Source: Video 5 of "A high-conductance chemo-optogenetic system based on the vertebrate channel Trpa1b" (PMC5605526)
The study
The authors express the zebrafish cation channel Trpa1b in chosen cells, add a small molecule that acts on it under violet light (optovin or its analog 4g6), and test this pairing as a tool for controlling cells with light.

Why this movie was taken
It belongs to the heart experiments in living larvae. Ventral views of a 2-day-old trpa1b-/- mutant heart expressing zTrpa1b (with EGFP) in cardiomyocytes, pretreated with 10 µM 4g6; ivabradine was injected to suppress the natural pacemaker. Violet pulses (415 nm, 30 ms) were aimed at a small circle on the atrium. Greyscale bright-field, about 100 frames/s, 40x objective; no fluorescent marker is shown. Eight panels (two rows of four): top left is before photoactivation; the others have rising stimulation frequency, left to right then down, up to 3.3 Hz. Labels (partly cut off) give stimulation frequency, then heartbeat frequency. The clock, bottom right, appears to read seconds:milliseconds, 0 to about 9.7 s. No scale bar.

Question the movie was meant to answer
How does the heart beat before photoactivation and under violet pulses of different frequencies, with 4g6 as the ligand?

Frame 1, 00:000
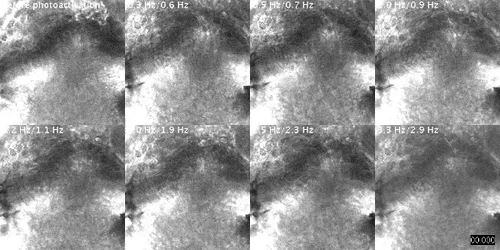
The heart of a 2-day-old zebrafish is a two-chambered tube in which pacemaker cells at the venous inflow normally fire first. Their depolarization passes through gap junctions across the atrium, pauses at the atrioventricular canal and then excites the ventricle; at this age, hearts generally beat at about 2 to 3 Hz. Ivabradine slows that rhythm by blocking HCN channels, which carry the pacemaker current. In this mutant, cardiomyocytes carry transgenic zTrpa1b, so violet light acting on 4g6 should open the channel, let in Na+ and Ca2+ and depolarize the illuminated atrial patch. If that patch reaches threshold, it becomes a substitute pacemaker.

The eight panels start together at clock zero, so each catches the heart at an arbitrary moment. Unstained tissue gives the contrast: a dark arched band, probably heart wall and blood-filled chamber, crosses every panel, with slightly different contour and darkness. One frame cannot separate beat phase from differences between recordings, and shows neither contraction nor a pulse.

The labels, measured over whole recordings, set the expectation: beats outnumber pulses at the lowest rate (0.6 versus 0.3 Hz), suggesting residual intrinsic or extra beats, but fall short at the highest (2.9 versus 3.3 Hz), suggesting that some pulses fail to capture.

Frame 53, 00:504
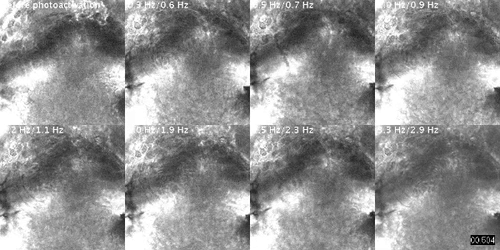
Pulses are reaching the atrium, and some already produce contractions. The flash is the light itself, not a tissue response, but it locates the target along the inner edge of the dark band. Flashes come at about 0.12 and 0.43 s in the 3.3 Hz recording, 0.23 s at 2.5 Hz, 0.41 s at 1.2 Hz, and 0.47 s at 1.0 and 2.0 Hz.

Under each pulse, zTrpa1b with 4g6 should depolarize the patch; force comes later, as excitation spreads and Ca2+ reaches the myofilaments. Fittingly, the 3.3 Hz atrium clears along its inner edge at about 0.27 to 0.39 s, roughly 0.16 s after its first flash, and the 2.5 Hz atrium begins clearing at about 0.43 s, 0.2 s after its own. The 1.0, 1.2 and 2.0 Hz atria have not yet answered pulses less than 0.1 s old. The 2.0 and 2.5 Hz atria also contract briefly near 0.1 s, possibly from pulses given before the clip.

The 0.5 Hz atrium starts contracting at about 0.45 s, with a thin dark line that may be its folded wall. No pulse has struck it, so residual pacemaking probably fired it. The unstimulated and 0.3 Hz recordings stay nearly still, consistent with long ivabradine pauses.

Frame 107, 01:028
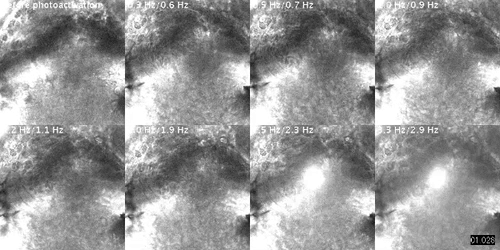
Every recording paced at 1.0 Hz or faster now shows contraction following light. After its pulse at about 0.41 s, the 1.2 Hz atrium clears along its inner edge, with a thin dark fold, at about 0.56 to 0.70 s. The 1.0 and 2.0 Hz atria, both pulsed at about 0.47 s, contract at about 0.68 to 0.83 and 0.62 to 0.74 s. The 2.5 Hz atrium is flashed at 0.64 s and clears from 0.76 s. The 3.3 Hz atrium clears near 0.65 and 0.97 s, one beat for each of its last two pulses. A lag of roughly 0.12 to 0.2 s suits a sequence of zTrpa1b current, action potential spread, Ca2+ release and shortening.

The 0.5 Hz atrium relaxes by about 0.7 s, and the 0.3 Hz atrium rests.

The unstimulated atrium contracts too, clearing along its inner edge from about 0.95 s and peaking near 1.02 s. With no light at all, this is a spontaneous beat, so ivabradine leaves some pacemaking. New pulses are striking the 2.5 and 3.3 Hz atria at 1.028 s; their responses should come later.

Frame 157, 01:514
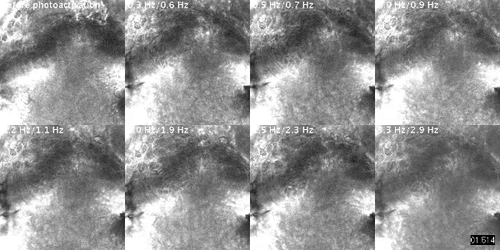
Light is setting the timing of several atria. The 1.2 Hz atrium is flashed at about 1.20 s, some 0.8 s after its first pulse, and again clears along its inner edge at about 1.36 to 1.49 s, with a thin dark fold. Repeating the earlier lag strengthens the case that zTrpa1b current triggers the beat. The 2.5 and 3.3 Hz atria, both pulsed at about 1.03 s, clear most near 1.27 s; the 2.0 Hz atrium, pulsed at 0.95 s, contracts at about 1.09 to 1.22 s. New flashes reach the 2.5, 2.0 and 1.0 Hz atria at about 1.44 to 1.48 s, after all three have relaxed.

The 0.5 Hz atrium receives its first flash of the clip at about 1.07 s but shows no contraction through 1.514 s, far beyond the usual lag. That pulse probably failed to capture, even though more than 0.4 s had passed since its last beat.

The 0.3 Hz atrium contracts at about 1.22 to 1.42 s without having been pulsed, so residual pacemaking probably fired it. The unstimulated beat is mostly over by about 1.15 s: it lasts little longer than the paced contractions.

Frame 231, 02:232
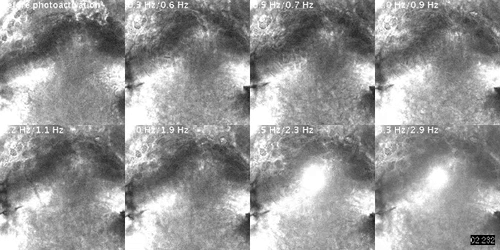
The medium and fast pulse rates each drive their own rhythm. The 2.0 Hz atrium contracts at about 1.59 to 1.69 s after its 1.46 s pulse, is flashed again at 1.96 s, and clears along its inner edge at about 2.12 s. The 2.5 Hz atrium clears near 1.67 and 2.08 s, about 0.2 s after pulses at 1.44 and 1.82 s. The 1.0 Hz atrium, pulsed at 1.48 s, contracts at about 1.71 to 1.86 s. The 1.2 Hz atrium, pulsed at 2.02 s, is contracting at 2.232 s with its thin dark fold.

The 3.3 Hz atrium beats near 1.57, 1.88 and 2.23 s, but its lag has stretched from about 0.16 s at the start to 0.23 s. Each pulse seems to find the cells less recovered than the one before. Its next flash, at 2.21 s, lands during a contraction, when capture should be hardest.

The 0.5 Hz atrium contracts at about 1.73 to 1.88 s, some 0.66 s after its pulse and 1.3 s after its last beat. That delay is too long for the usual response, so residual pacemaking probably fired it. The 0.3 Hz atrium receives its first pulse at about 2.08 s, and the unstimulated heart rests.

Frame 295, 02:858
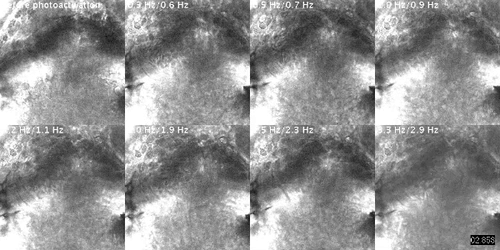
The fastest pacing now outruns the heart. The 3.3 Hz pulse at about 2.21 s, given during the previous contraction, gets no answer: the atrium refills by about 2.35 s and stays filled until 2.62 s. The next pulse, at 2.52 s, is followed by contraction at about 2.66 s, a short lag of 0.14 s. Lengthening lag, a dropped beat, then a quick recovered response resemble Wenckebach periodicity, as expected if each pulse meets cells further into their refractory period until one is skipped.

Slower rates capture. The 2.5 Hz flashes at about 2.23 and 2.64 s are followed by contraction near 2.48 and 2.87 s. The 2.0 and 1.0 Hz atria, both pulsed at 2.47 s, contract from about 2.60 and 2.68 s. At 2.0 Hz a second, later movement near the midpoint of the arch follows the 2.12 s beat but not the 2.60 s one. It is probably ventricular, which would mean that only alternate atrial beats cross the atrioventricular canal.

The 0.3 Hz atrium contracts at about 2.43 to 2.60 s, 0.35 s after its pulse, so light may have triggered it. The unstimulated atrium beats again at about 2.78 to 2.91 s, 1.8 s after its last. The 0.5 Hz atrium rests, and the 1.2 Hz atrium is pulsed at 2.81 s.

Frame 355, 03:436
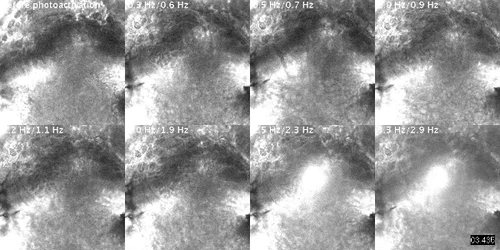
Light keeps the paced atria in step and now also fires the 0.5 Hz atrium. The 2.0 Hz atrium is flashed at about 2.95 s, shows a dark fold at 3.14 s and clears at about 3.13 to 3.24 s. The 2.5 Hz atrium, flashed at about 3.03 s, contracts near 3.24 s and has relaxed before its next flash at 3.436 s, so the patch has time to repolarize. The 1.2 Hz atrium contracts near 3.03 s, about 0.2 s after its 2.81 s pulse.

The 0.5 Hz atrium is flashed at about 3.07 s and contracts from about 3.30 s. That lag of 0.23 s matches the faster recordings, so this beat is probably light-driven, unlike its two earlier ones.

The 3.3 Hz atrium beats near 3.03 s, 0.17 s after its 2.81 s pulse. After its 3.13 s pulse it clears later, from about 3.36 s, and is still contracting when flashed again near 3.42 s. Its lag is lengthening again after the dropped beat.

The late movement at the arch midpoint also alternates at 2.5 Hz, following the beat near 2.87 s but not the one near 3.24 s. The unstimulated atrium had largely relaxed by about 3.0 s and now rests.

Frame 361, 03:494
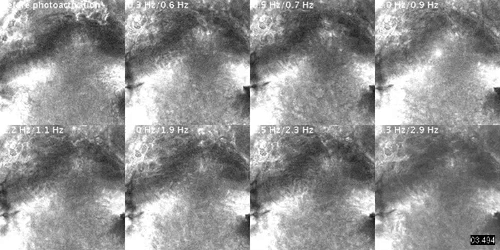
The 1.0 Hz atrium receives its next pulse at about 3.474 s, fading by 3.494 s, one second after its last. Each of its three previous pulses was followed by contraction after about 0.2 s, so light rather than residual pacemaking sets this rhythm. The 2.0 Hz atrium is lit at about 3.456 to 3.474 s, half a second after its last pulse, as expected.

The 1.0, 2.0 and 2.5 Hz atria show no contraction from these newest pulses yet. That fits the lag: zTrpa1b should already be depolarizing the patch, while excitation spread and Ca2+ release are probably still under way. The 3.3 Hz atrium is clear along its inner edge at about 3.456 s, but this beat belongs to its 3.13 s pulse; the 3.42 s flash fell during it.

The 0.5 Hz atrium finishes its light-driven beat: its thin fold is gone by 3.456 s and the dark band is being restored by about 3.474 s, probably as Ca2+ leaves the myofilaments and the chamber refills. The unstimulated, 0.3 and 1.2 Hz recordings show no new beat.

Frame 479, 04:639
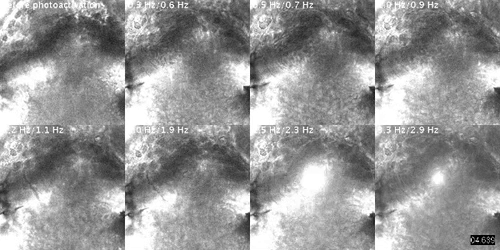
Even without light the heart still fires slowly on its own: the unstimulated atrium, at rest at 4.445 s, contracts at about 4.48 to 4.62 s. This third beat, about 1.7 s after the last, supports slow intrinsic beating that ivabradine leaves in place. The 0.3 Hz atrium contracts near 4.27 s, more than 2 s after its only pulse so far, so residual pacemaking probably fired this beat.

The 2.0 Hz atrium contracts near 3.65 and 4.21 s and shows its thin dark fold at 4.639 s, each about 0.2 s after a pulse. The 1.2 Hz atrium, pulsed at 3.61 and 4.41 s, contracts near 3.84 s and folds again now. The 1.0 Hz atrium clears near 3.82 s, after its 3.47 s pulse.

The 2.5 Hz atrium contracts near 3.67 and 4.08 s, but after its 4.23 s pulse it is still relaxed at 4.445 s and clears only from about 4.48 s. A lag of 0.25 s suggests that zTrpa1b current met incompletely recovered cells. The 3.3 Hz atrium goes further: its lag stretches to about 0.29 s, then perhaps 0.37 s for a beat near 4.13 s, and one of its pulses, probably that at 4.02 s, gets no beat of its own. Contraction resumes promptly near 4.46 s after the 4.31 s pulse. The 0.5 Hz atrium rests.

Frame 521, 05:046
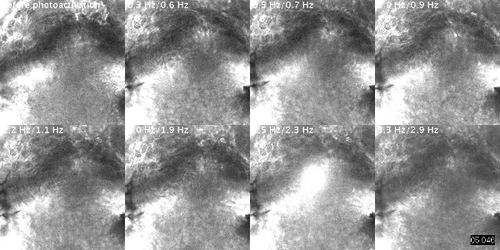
Each pulse at 1.0 to 3.3 Hz is now followed by an atrial contraction, but in the 2.5 Hz recording the response comes late. After its 4.639 s flash, that atrium still looks relaxed at 4.852 s, shows its thin wall fold at 4.911 s and is clear along its inner edge at 4.969 s. This lag of about 0.25 s, against about 0.2 s for most earlier beats, suggests that zTrpa1b current reaches threshold later or that excitation spreads more slowly through partly recovered cells. The next flash, at about 5.03 s, follows directly on this contraction.

The 3.3 Hz atrium, pulsed at 4.62 s, clears near 4.87 s and is flashed again by 4.911 s, leaving almost no rest. The 1.2 and 2.0 Hz atria finish their beats by about 4.775 s; the latter is pulsed again near 4.95 s. The 1.0 Hz atrium contracts from about 4.70 to 4.85 s, after its pulse near 4.46 s.

The 0.5 Hz atrium begins clearing at 5.046 s, nearly 2 s after its last pulse and before any new one, so this beat is probably intrinsic. The unstimulated beat is nearly over by about 4.75 s, and the 0.3 Hz atrium rests.

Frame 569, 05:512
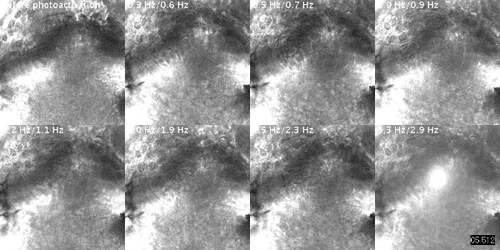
Pulses now meet hearts at very different stages of recovery, and the outcome differs accordingly. At about 5.07 s one flash strikes the resting 0.3 Hz atrium, which contracts at about 5.32 to 5.49 s; that lag of 0.25 s suggests light triggered it. At the same moment a flash strikes the 0.5 Hz atrium, already contracting. Its beat peaks near 5.14 s and no second beat follows, probably because the cells were refractory.

The 1.2 Hz atrium, pulsed at 5.202 s, folds and clears along its inner edge at 5.435 s and is relaxing by 5.512 s. The 2.0 Hz atrium folds at 5.124 s and clears by 5.202 s after its 4.95 s pulse. The 2.5 Hz atrium clears most near 5.30 s, about 0.2 s into its response to the 5.03 s pulse, so its lag has shortened again. The next pulses reach the 2.0, 2.5 and 1.0 Hz atria at about 5.44 to 5.47 s.

The 3.3 Hz atrium contracts near 5.16 s and again from about 5.40 s, peaking near 5.45 s, so its pulses at 4.91 and 5.22 s both appear to capture. The 5.512 s flash arrives as that second beat ends. The unstimulated heart shows no new beat, and the 1.0 Hz atrium has not yet contracted again.

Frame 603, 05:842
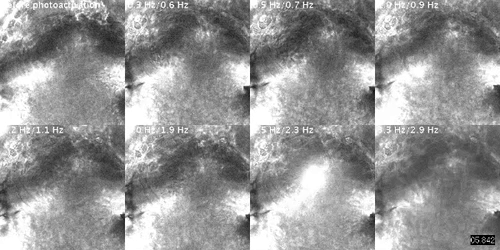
Faster pacing keeps each beat close to its pulse. The 2.0 and 2.5 Hz atria both clear along the inner edge at about 5.63 to 5.67 s and have relaxed by 5.746 s, roughly 0.2 s after pulses near 5.45 s. The 2.5 Hz atrium is flashed again at 5.842 s, now well relaxed, so its zTrpa1b current should meet mostly recovered cells. The 1.0 Hz atrium, pulsed near 5.47 s, is clearing by about 5.71 s, folds at 5.784 s and is still contracting at 5.842 s, about a second after its last beat.

The 3.3 Hz atrium looks mostly relaxed from about 5.63 to 5.75 s, then clears and folds by 5.842 s. Contraction starts about 0.25 s after its 5.51 s flash, longer than the roughly 0.17 s of the beat before. Its next flash, at about 5.82 s, falls within this contraction, so the cells again have little time to recover.

The unstimulated, 0.3, 0.5 and 1.2 Hz recordings show no new beat.

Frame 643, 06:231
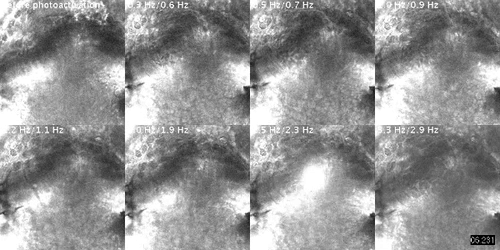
Light continues to set the beat at mid to high pulse rates. The 2.5 Hz atrium, flashed at 5.842 s, stays relaxed through 5.978 s, begins clearing near 6.036 s, folds and clears most at 6.095 s and is refilling by 6.172 s. The 2.0 Hz atrium, flashed at about 5.96 s, folds at 6.172 s and is near full contraction at 6.231 s. Lags of about 0.23 and 0.17 s suggest that conduction and Ca2+-driven shortening take much of the delay, although slow zTrpa1b opening could contribute.

The 2.5 Hz atrium is flashed again at 6.231 s after visibly relaxing, so its cells have probably regained much of their excitability. The 1.2 Hz atrium, pulsed near 6.02 s, folds from 6.172 s, again 0.8 s after its last beat. The 1.0 Hz atrium finishes its beat by about 6.0 s. The 3.3 Hz atrium gives a beat at about 6.06 to 6.13 s, roughly 0.23 s after its 5.82 s pulse, but the next flash, near 6.11 s, overlaps it and hides its size.

The unstimulated, 0.3 and 0.5 Hz recordings show no new beat.

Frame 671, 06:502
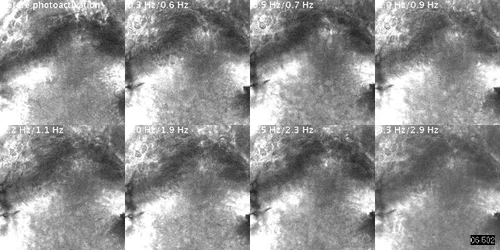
The 0.5 Hz heart beats again, this time on its own timing. Its atrium begins to clear near 6.33 s, shows its thin wall fold from about 6.37 to 6.44 s, and starts losing that fold by 6.502 s. This comes about 1.3 s after both its last beat and its last pulse, far beyond the usual lag, so residual pacemaking probably fired it.

The 2.5 Hz atrium again follows its light: pulsed at 6.231 s, it stays relaxed through about 6.37 s, folds near 6.44 s and is clear until about 6.50 s. Its lag stays close to 0.2 s, so capture looks stable here.

The unstimulated atrium contracts at about 6.27 to 6.42 s, about 1.8 s after its last beat, as slow intrinsic pacemaking would predict. The 3.3 Hz atrium contracts at about 6.39 to 6.48 s, some 0.27 s after its 6.11 s pulse. Its next flash, near 6.42 s, falls during this contraction, where recovery is least.

The 1.2 and 2.0 Hz atria have relaxed by about 6.37 s, and new pulses reach the 1.0 and 2.0 Hz atria near 6.46 s. The 0.3 Hz atrium rests.

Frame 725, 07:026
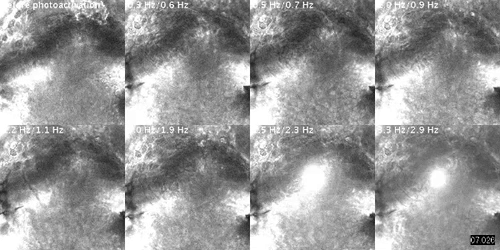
The 3.3 Hz atrium drops another beat while slower pacing holds. Its pulse at about 6.42 s landed during a contraction and brings no response: the atrium stays filled until about 6.8 s. The following pulse, at 6.72 s, is answered by contraction at about 6.85 to 6.95 s, with a lag of only 0.14 s. A quick response after a pause again fits recovered excitability.

The 2.0 Hz atrium, pulsed near 6.46 s, folds and clears along its inner edge at 6.677 s and is flashed again at 6.949 s, well relaxed. The 2.5 Hz atrium, pulsed near 6.64 s, clears again near 6.87 s and is refilling by 6.949 s before its 7.026 s flash. The 1.0 Hz atrium, also pulsed near 6.46 s, is clear by 6.755 s and folds at 6.852 s. The 1.2 Hz atrium, pulsed near 6.81 s, folds at 7.026 s.

The 0.3 Hz atrium contracts at about 6.68 to 6.87 s, 1.6 s after its last pulse and 1.3 s after its previous beat, so residual pacemaking probably fired it. The 0.5 Hz atrium has relaxed, and the unstimulated heart shows no new beat.

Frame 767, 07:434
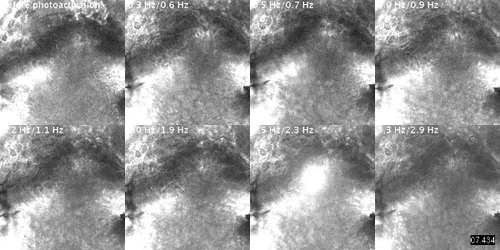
Pulse-triggered beats follow in four recordings in this interval. The 2.0 Hz atrium, pulsed at 6.949 s, folds at 7.162 s and is clear along its inner edge at 7.221 s, repeating the lag of about 0.2 s. The 2.5 Hz atrium, flashed at 7.026 s, stays filled through about 7.16 s and clears near 7.32 s. Its next flash, at 7.434 s, comes soon after that contraction, when some cells may still be recovering.

The 3.3 Hz atrium, flashed together with it, contracts at about 7.20 to 7.32 s, a lag of 0.19 s and a little longer than the beat before. Its next flash, near 7.32 s, falls on the end of this contraction.

The 0.5 Hz atrium is flashed at about 7.05 s, begins clearing near 7.30 s, folds at 7.376 s and is still clear at 7.434 s. A lag of 0.25 s points to a light-driven beat. It comes only a second after an intrinsic one, so the pulse captured before the residual pacemaker was likely to fire again.

The 1.2 Hz atrium relaxes by about 7.16 s; the unstimulated, 0.3 and 1.0 Hz recordings show no new beat.

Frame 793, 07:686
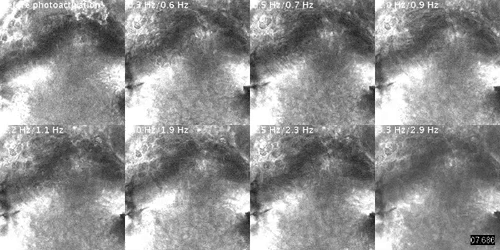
Light again starts atrial beats. The 1.0 Hz atrium is pulsed at about 7.48 s, keeping its one-second schedule. Every earlier pulse in this recording has been followed by one contraction after about 0.2 to 0.3 s, as expected if zTrpa1b current paces it, though this pulse has produced no clear contraction yet.

The 2.0 Hz atrium, pulsed at the same moment, stays filled through about 7.61 s, then clears along its inner edge and is clear at 7.686 s, repeating the lag of about 0.2 s. The 2.5 Hz atrium, flashed at 7.434 s, remains mostly filled and is just starting to clear, at the long end of its range of lags.

The 1.2 and 3.3 Hz atria are flashed at about 7.61 s. The 3.3 Hz atrium clears by 7.65 s, too soon for that pulse, so the beat belongs to the one at 7.32 s, with a lag of about 0.29 s. The new pulse therefore meets cells that have only just been excited.

The 0.5 Hz atrium relaxes by 7.53 s; the unstimulated and 0.3 Hz recordings show no beat.

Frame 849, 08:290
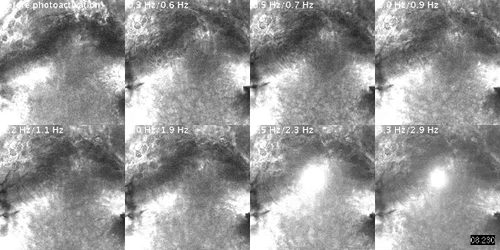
Pulses caught in the last interval now show their outcomes, while the unstimulated heart keeps its own slow rhythm. The 1.0 Hz atrium folds and clears along its inner edge at about 7.78 s, after its 7.48 s pulse. The 1.2 Hz atrium, pulsed at about 7.61 s, folds near 7.86 s. Both are relaxing about a tenth of a second later.

The 3.3 Hz pulse at 7.61 s fails: that atrium relaxes by about 7.8 s and stays filled until after 8.0 s. The next pulse, at 7.92 s, is answered by contraction at about 8.07 to 8.19 s. A failure on a pulse given during contraction, then a prompt response, again points to refractoriness.

The 2.0 Hz atrium, flashed at about 7.97 s, folds near 8.15 s. The 2.5 Hz atrium clears near 7.76 s, refills, and contracts again near 8.07 s, about 0.2 s after its 7.82 s pulse. It has visibly relaxed before its next flash, now at about 8.23 s.

The unstimulated atrium contracts at about 8.0 to 8.13 s, about 1.7 s after its last beat. The 0.3 Hz atrium is pulsed at about 8.06 s but has not yet contracted; the 0.5 Hz atrium rests.

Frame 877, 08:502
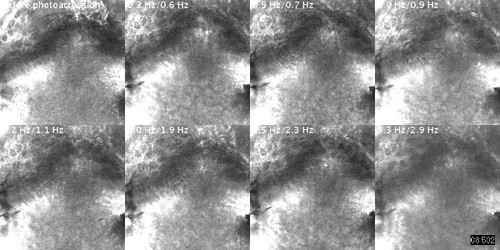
The 0.3 Hz heart now beats in response to light. Pulsed at about 8.06 s, its atrium shows a thin fold and clears along its inner edge from about 8.31 to 8.46 s, then starts to recover by 8.502 s. Its lag of 0.25 s matches that after the 5.07 s pulse. All three of its pulses have now been followed by a beat within about 0.35 s, and the beats near 1.3, 4.3 and 6.8 s fell between them, so residual pacemaking probably supplied those.

The 2.5 Hz atrium, pulsed at about 8.23 s, stays filled through 8.37 s, then folds and clears near 8.46 s, so the usual lag of about 0.2 s holds. The 3.3 Hz atrium, pulsed at 8.21 s, contracts at about 8.40 s, also about 0.2 s later.

New pulses strike the 1.2 Hz atrium near 8.41 s and the 1.0 and 2.0 Hz atria near 8.46 s, too recently for contraction. The unstimulated and 0.5 Hz recordings show no new beat.

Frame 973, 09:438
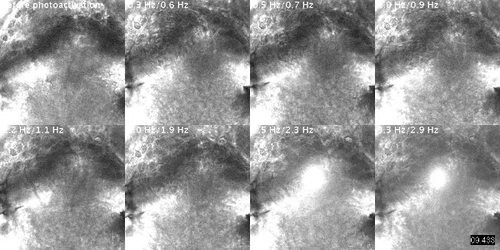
Two limits on pacing show here: fast pulses outrun recovery, and slow pulses leave room for intrinsic beats. The 3.3 Hz pulse at about 8.81 s lands during a contraction and fails; the atrium stays filled until after 9.2 s. The pulse at 9.12 s is then answered from about 9.26 s. The 2.5 Hz atrium also drops a beat for the first time: flashed at about 9.03 s, shortly after a beat near 8.89 s, it stays filled through 9.438 s, when the next flash arrives. Both failures fit zTrpa1b current meeting cells that cannot yet reach threshold, although at 2.5 Hz similar timing had sometimes captured.

Slower pacing is steadier. The 1.2 and 2.0 Hz atria fold at 8.657 s, about 0.2 s after their pulses, and the 1.0 Hz atrium at 8.812 s. The 1.2 Hz atrium folds again now, after its usual 0.8 s.

The 0.5 Hz atrium beats twice in quick succession. The first contraction, from about 8.97 s, begins before its pulse at 9.05 s and is probably intrinsic. The second, at about 9.26 to 9.38 s, follows that pulse by 0.2 s and is probably light-driven. The unstimulated atrium contracts near 9.42 s, only about 1.35 s after its last beat, so its intrinsic rhythm is irregular. The 0.3 Hz atrium rests.

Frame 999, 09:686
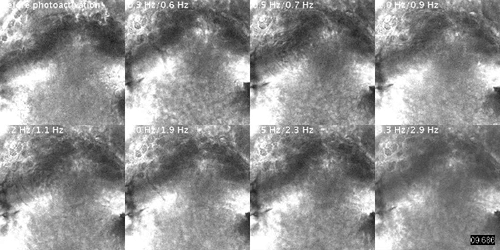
The movie ends with light-driven and probably intrinsic beats side by side. The 2.5 Hz atrium, flashed at 9.438 s after one missed beat, stays filled through about 9.51 s, folds near 9.59 s and is clear along its inner edge by 9.65 s. The short lag of about 0.16 s suits well-rested cells and shows that the dropped beat was not a lasting loss of response. The 2.0 Hz atrium, flashed at about 9.47 s, folds at 9.686 s. The 1.0 Hz atrium is flashed with it but is not yet clearly contracting, as its longer lag predicts.

The 3.3 Hz atrium, flashed near 9.41 s, relaxes from its previous beat, then clears again from about 9.65 s, so this pulse captures.

The 0.3 Hz atrium folds from about 9.59 s and stays contracted at 9.686 s, 1.5 s after its last pulse. Residual pacemaking probably fired this one, filling the long gap between pulses.

The 1.2 Hz atrium relaxes by about 9.51 s, and the 0.5 Hz atrium rests. The unstimulated beat is largely over by about 9.6 s.

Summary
Violet light acting on 4g6 should open zTrpa1b in cardiomyocytes, letting Na+ and Ca2+ depolarize a small atrial patch. Once that patch reaches threshold, excitation spreads through gap junctions and the atrium contracts, here clearing along its inner edge with a thin wall fold. Ivabradine slows the natural pacemaker but does not stop it: the unstimulated atrium beats near 1.0, 2.8, 4.6, 6.35, 8.1 and 9.4 s, each contraction lasting about 0.14 s at half height. At 0.3 Hz there are seven beats for three pulses, and each pulse is followed by a beat after 0.25 to 0.35 s. At 0.5 Hz there are eight beats for five pulses; those at 3.07, 7.05 and 9.05 s are answered after 0.2 to 0.25 s, while the pulse at 1.07 s apparently fails and the one at 5.07 s falls on an intrinsic beat. At 1.0, 1.2 and 2.0 Hz every pulse with time to respond is followed by one contraction. At 2.5 Hz, 23 of 24 pulses are; the one at 9.03 s is missed. At 3.3 Hz, 27 beats follow 32 pulses, with failures at 2.21, 6.42, 7.61 and 8.81 s, and probably 4.02 s.

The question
The movie answers it well for the atrium. Before photoactivation the heart beats slowly, at about 0.6 Hz. At 0.3 and 0.5 Hz, light-driven and intrinsic beats mix. From 1.0 to 2.0 Hz the atrium follows light one for one, at 2.5 Hz almost so, and at 3.3 Hz it reaches about 2.8 Hz, close to the labelled 2.9 Hz. Labels slightly below the pulse rate do not prove dropped beats, since at 1.2 Hz every pulse captured although the label reads 1.1 Hz. Without 4g6-free or transgene-free controls, the movie cannot show that pacing requires both. The ventricle is not clearly outlined, so its response is only inferred below.

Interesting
First, 3.3 Hz pacing fails in a pattern. The lag from pulse to contraction grows from about 0.15 s to nearly 0.3 s or more over several beats, one pulse goes unanswered, and the next is answered quickly. This resembles Wenckebach periodicity and suggests pulses creeping into the refractory period. I am fairly confident of the dropped beats, less so of their electrical cause. Voltage imaging with varied pulse energy would test it.

Second, a later movement near the arch midpoint, peaking about 0.15 s after the atrium, follows every beat at 1.0 and 1.2 Hz but only every second beat at 2.0 and 2.5 Hz, and comes about every 0.75 s at 3.3 Hz. If it is ventricular, atrioventricular conduction blocks 2:1 although the atrium is captured. Ivabradine also inhibits hERG, the channel carrying a repolarizing K+ current [PMC8620628], so a prolonged ventricular action potential is one possible cause. The alternation is clear; that it is ventricular is a guess, which two-chamber voltage or Ca2+ imaging would settle.

Third, extra beats occur at 0.3 and 0.5 Hz, but none from 1.0 Hz upward. Faster light-driven beats may reset or suppress the residual pacemaker before it fires. I am moderately confident. Single pulses at different phases of the intrinsic cycle, and the pause after pacing stops, would test this.

